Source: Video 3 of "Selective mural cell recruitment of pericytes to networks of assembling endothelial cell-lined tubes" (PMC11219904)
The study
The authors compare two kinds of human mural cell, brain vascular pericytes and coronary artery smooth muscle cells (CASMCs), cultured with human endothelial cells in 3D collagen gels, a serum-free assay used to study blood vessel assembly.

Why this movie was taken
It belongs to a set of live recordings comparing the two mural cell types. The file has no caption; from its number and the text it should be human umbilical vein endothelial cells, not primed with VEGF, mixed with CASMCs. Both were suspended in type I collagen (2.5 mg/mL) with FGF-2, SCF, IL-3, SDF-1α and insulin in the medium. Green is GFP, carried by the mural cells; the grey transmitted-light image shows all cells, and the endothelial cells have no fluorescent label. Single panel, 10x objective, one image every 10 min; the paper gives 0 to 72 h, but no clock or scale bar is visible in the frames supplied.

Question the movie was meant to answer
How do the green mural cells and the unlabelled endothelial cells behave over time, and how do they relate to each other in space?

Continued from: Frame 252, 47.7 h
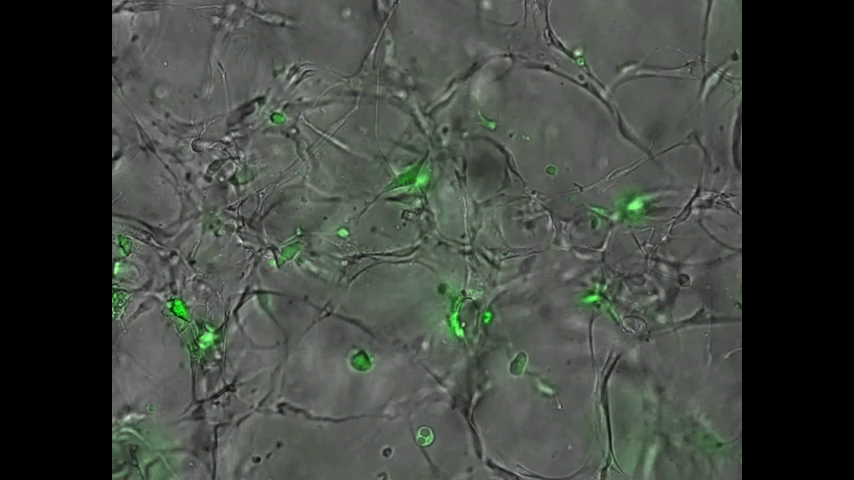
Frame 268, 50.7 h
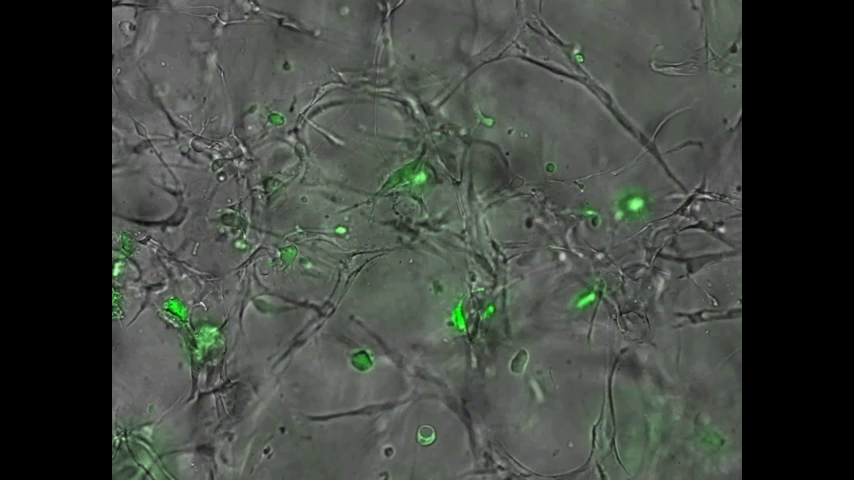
The presumed endothelial cells are lengthening a few cords while shedding side links. The upper-right cord grows past the oblique strand it had just met and reaches the right-hand node by about 50.2–50.7 h, while that strand thins. In the lower left, a new double-edged cord grows down from the centre from 48.3 h, and the long horizontal strand pulls back from its left end. Traction along aligned collagen probably favours such straight paths; the double edges do not prove a lumen.

The central smooth muscle cell's two GFP-bearing lobes stay put and keep the same spacing, while the clear outline between them is still a wide oval at 49.0 h and narrow by 50.2–50.7 h. Because the lobes do not close in, they are probably not squeezing it. A cord enters from above, so endothelial processes may have shifted within the pocket, but a shrinking vacuole would look similar. Beside the ring-shaped structure, the spiky smooth muscle cell condenses into a short rod, and the thin strand joining it to the lower-right cord breaks. Its upper neighbour rounds up. I see no spreading along cords.

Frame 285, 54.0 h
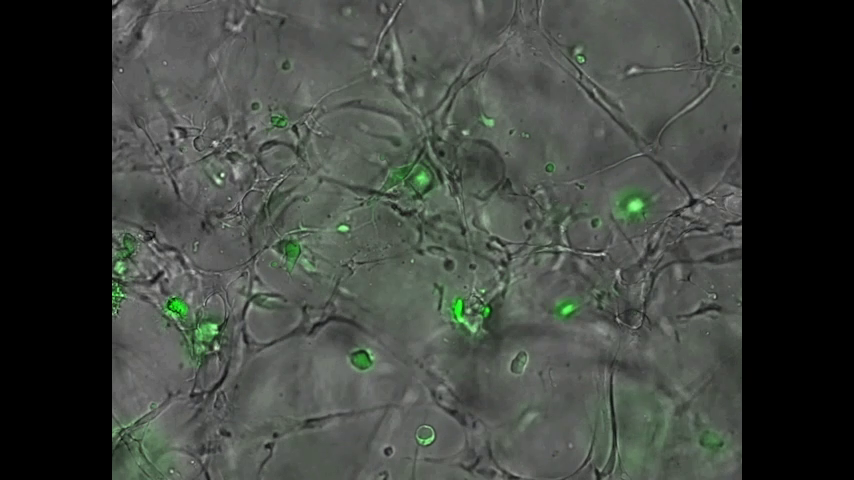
The presumed endothelial cells are still rebuilding the network, and even its trunk cord proves unstable. The broad cord running from the upper node to the central smooth muscle cell thins from about 51.9 h and is a fine thread by 53.4–54.0 h, as if its cells were pulled toward the nodes. The double-edged lower-left cord leaves its central attachment by about 51.9 h, and its remainder joins a closed loop further left, so a lasting lumen there is unsupported. At upper right, a new branch connects the long diagonal cord to a neighbouring junction by 54.0 h.

The central smooth muscle cell's lobes become joined underneath by a GFP-bearing bridge by 53.4 h, forming a cup around clear bodies. This favours one cell over two; it could be holding endothelial remnants or its own vacuoles, but no coat spreads up the cord. The rod-shaped smooth muscle cell shortens and drifts from the ring-shaped structure toward the centre, away from its former contact, probably crawling, though gel traction could also carry it.

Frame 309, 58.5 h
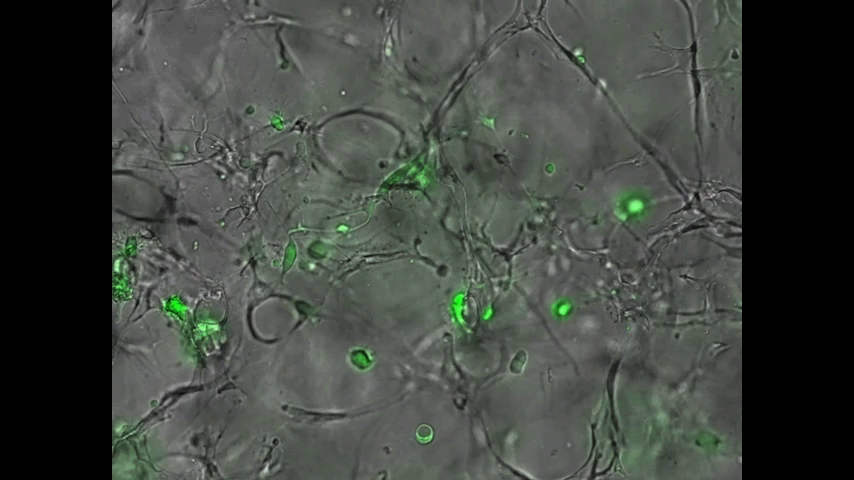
The presumed endothelial cells rebuild the trunk they had nearly lost: the thread from the upper node to the central smooth muscle cell becomes a parallel-edged bundle by about 56.2 h and forks around a clear oval between that cell's GFP-bearing lobes by 56.8 h, an arrangement kept to 58.5 h. The thinning was therefore reversible, and the smooth muscle cell probably marks a lasting attachment point. This continuity favours gripped endothelial processes over a vacuole, but two strands would look like a lumen, and GFP does not spread up the cord.

The triangular smooth muscle cell lengthens downward and left from 54.7 h, and its bent process meets a thin GFP-bearing strand by about 56.2 h, so mural cells also seem to contact each other. Nearby, a spindle and a dimmer rounded body separate by 55.5 h, either overlapping cells or a division.

Elsewhere, traction probably tightens the lower-left loop into a ring and pulls straight a cord to the right-hand node, while the ring-shaped structure breaks up.

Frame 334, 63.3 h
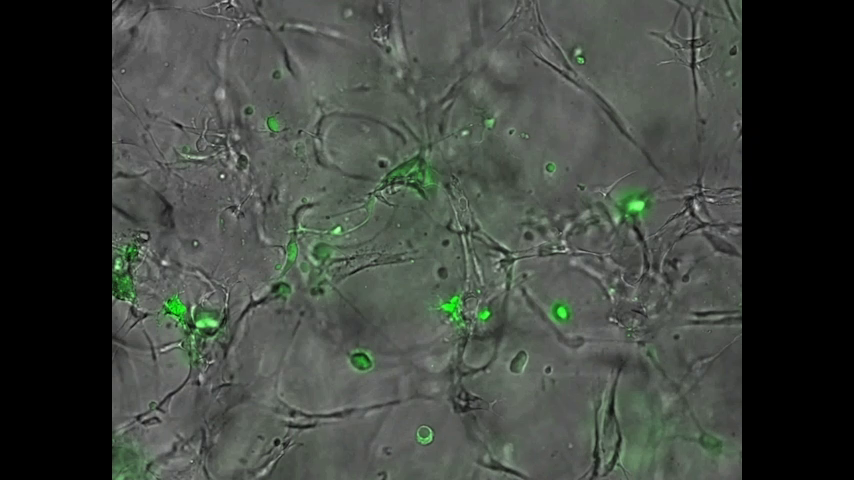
The presumed endothelial cells strengthen one cord while its surroundings come apart. The bundle entering the central smooth muscle cell broadens from about 60.8 h and keeps its paired edges, making it the most persistent lumen candidate so far, though two parallel strands remain possible. Its upper end is blunt and apparently free beside the triangular smooth muscle cell by 63.3 h, while a cord continues below the central cell. Nearby, the lower-left ring opens by about 60.0 h, and the diagonal upper-right cord pulls back from its node, probably as traction exceeds adhesion.

The central smooth muscle cell holds its place, but its crescent retracts and grows outward spikes by 62.5–63.3 h. The GFP bridge between its lobes is no longer visible, weakening the one-cell reading and any case for wrapping. The triangular cell gains a thin, straight link to a small GFP-bearing cell at upper right. A dim, spread GFP-bearing cell at the former ring moves toward the spindle and partly rounds up. Mural cells thus probe and meet each other without visibly coating the cord.

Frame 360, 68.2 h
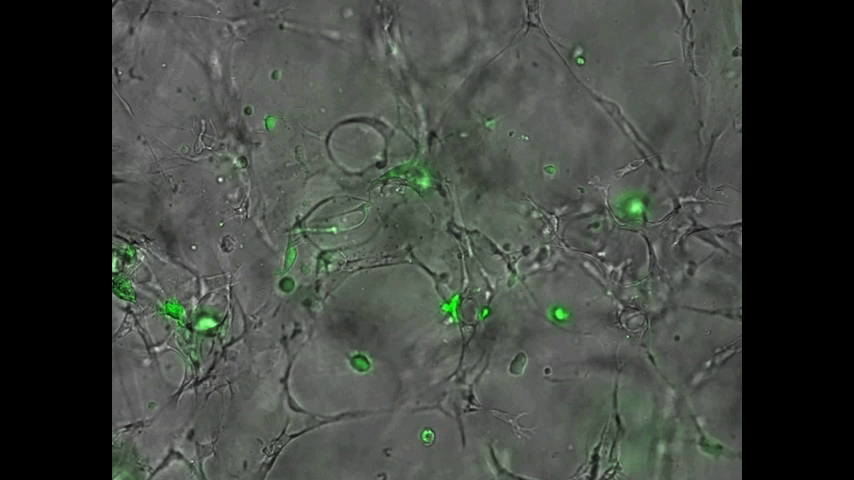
The presumed endothelial cells are reconnecting cords around the central smooth muscle cell and tightening loops. The unlabelled bundle beside the GFP-bearing spindle lengthens rightward and bends down from 65.7 h, then reaches the central cell's left lobe by 67.4–68.2 h, strengthening its role as an attachment site. The loop beside the triangular smooth muscle cell contracts into a smooth ring between 65.7 and 68.2 h, probably under actomyosin traction. It appears to be a cord encircling collagen, which is not evidence of a lumen. The upper-right diagonal cord regains its node by about 65.7 h. The broad paired-edge bundle narrows and its upper end draws out toward the triangular cell, weakening that lumen candidate.

The triangular cell extends GFP up the base of the cord above from 65.7 h, a local alignment without visible encirclement, while its thin link to the upper-right GFP-bearing cell fades. The dim GFP-bearing body below the spindle rounds into a sphere by 65.0 h. The central lobes still flank a clear oval without spreading along cords. Near the bottom, a lone rounded smooth muscle cell that was a GFP rim around a clear space becomes irregular from about 65 h and shrinks into a smaller, brighter body by 66–68 h, which suggests its vacuole is collapsing and the cell is failing.

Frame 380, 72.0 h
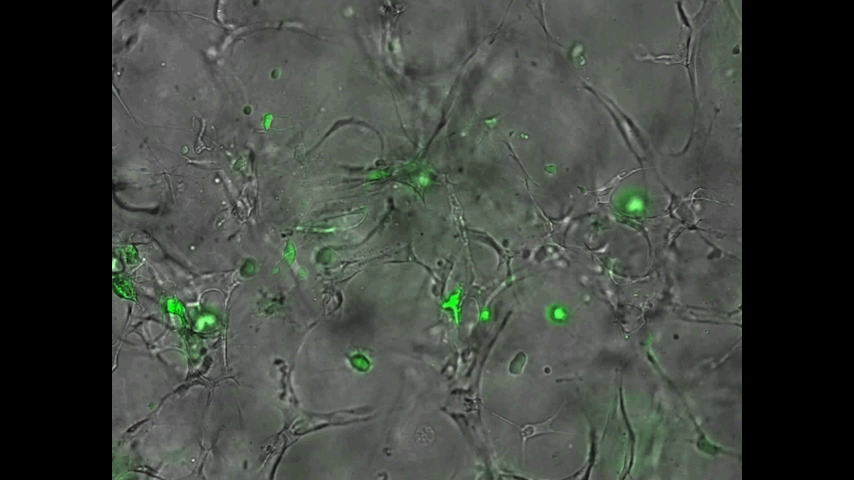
The presumed endothelial cells end the recording still rebuilding their network. The smooth ring beside the triangular smooth muscle cell opens into an arch by 69.5 h, confirming it was a cord, not a lumen. The horizontal cord near the bottom also breaks from its node by then, while the bundle below the central smooth muscle cell thickens and a diagonal cord grows above the triangular cell. Traction probably breaks some links while reinforcing others.

The triangular cell's processes stretch left and its GFP splits into two patches, without visibly coating the cords. The central cell's left lobe lengthens downward, still anchored. The dim body beside the spindle rounds into a sphere, while the sphere below the spindle drifts away from it.

The shrunken, lone rounded smooth muscle cell near the bottom loses all its GFP within one frame, between 68.4 and 68.6 h, leaving a faint ghost. Neighbours keep their GFP, which argues against bleaching, so membrane rupture and leakage are likely, meaning cell death.

Over 72 h, these mural cells touch, anchor or briefly follow cords, but I see no sustained coating or continuous lumen.

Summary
Two human cell types share a collagen gel. Presumed endothelial cells pull on the gel and build a network, while GFP-bearing smooth muscle cells mostly probe and contract locally. At 0 h nearly all cells are single and many are round. By 4.2 h endothelial cells polarise; they form short cords by 12.0 h, branching cords by 15.4–18.2 h and loops by 29.1 h. The network never settles: loops collapse by 32.5 h, and a trunk cord thins by 54.0 h and re-forms by 56–58 h. Integrin adhesion, actomyosin traction and matrix proteolysis probably drive this. Paired edges appear in some cords, but no continuous lumen is resolved.

Smooth muscle cells vary. Some stay round, several spread and retract, one crosses to a cord junction (16.0–25.8 h), and another follows a cord downward (39.3–45.2 h) for about seven widths of a rounded cell. A central cell stays put while cords converge on it, and curves around a clear pocket from about 30 h. At 72.0 h cords remain, but GFP is concentrated in separate bodies and short processes.

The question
The movie answers this partly. The two populations share space and touch repeatedly, but mural contacts are mainly at tips, edges and nodes, and often break. The 15.4, 32.5, 50.7 and 72.0 h frames show compact or spiky GFP-bearing cells beside cords rather than continuous GFP along them. The exceptions are brief cord-following (a thin spindle at 26–29 h, another cell at 39.3–45.2 h), the central cell's GFP ring at about 37 h and lobes flanking a cord (47.7–72.0 h), and a long strand at lower right with GFP at both ends at 72.0 h. So association is local, without visible sustained coating. In related cultures, pericytes elongate, invade and migrate along the outer tube surface (PMC9441561). One uncaptioned companion movie has more, slimmer GFP-bearing cells, a larger share of them elongated, while another with large GFP-bearing cells resembles this one. That fits a mural-cell difference, but their identities are not given. Defocus, one viewing plane and unlabelled endothelial cells prevent conclusions about true wrapping or lumens.

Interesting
First, the central smooth muscle cell remains near its starting place while cords repeatedly attach. It could be a mechanical anchor that stiffens or aligns collagen. Its position is clear; the function is a guess. Ablating it, or inhibiting its myosin, while imaging collagen by reflection would test this.

Second, the trunk cord thins to a thread and re-forms along a similar path by 56–58 h. Endothelial cells may leave a matrix track, such as aligned fibres or a proteolytic tunnel, that others reuse. Once such tunnels exist, endothelial networks can remodel in them without MT1-MMP (PMC9441561), so regrowth that survives metalloproteinase inhibition begun after thinning would favour a tunnel. I am moderately sure of the regrowth, less of the track. Endothelial labelling and collagen imaging would help.

Third, a lone round smooth muscle cell holds clear compartments at 15.4 h, is a thin GFP rim around a large one at 32.5–50.7 h, shrinks and brightens from about 65 h, and loses all GFP between 68.4 and 68.6 h. Vacuolation may precede lytic death when cells fail to spread. The loss is clear, its cause uncertain. Propidium iodide, caspase and lysosome reporters would distinguish the routes.

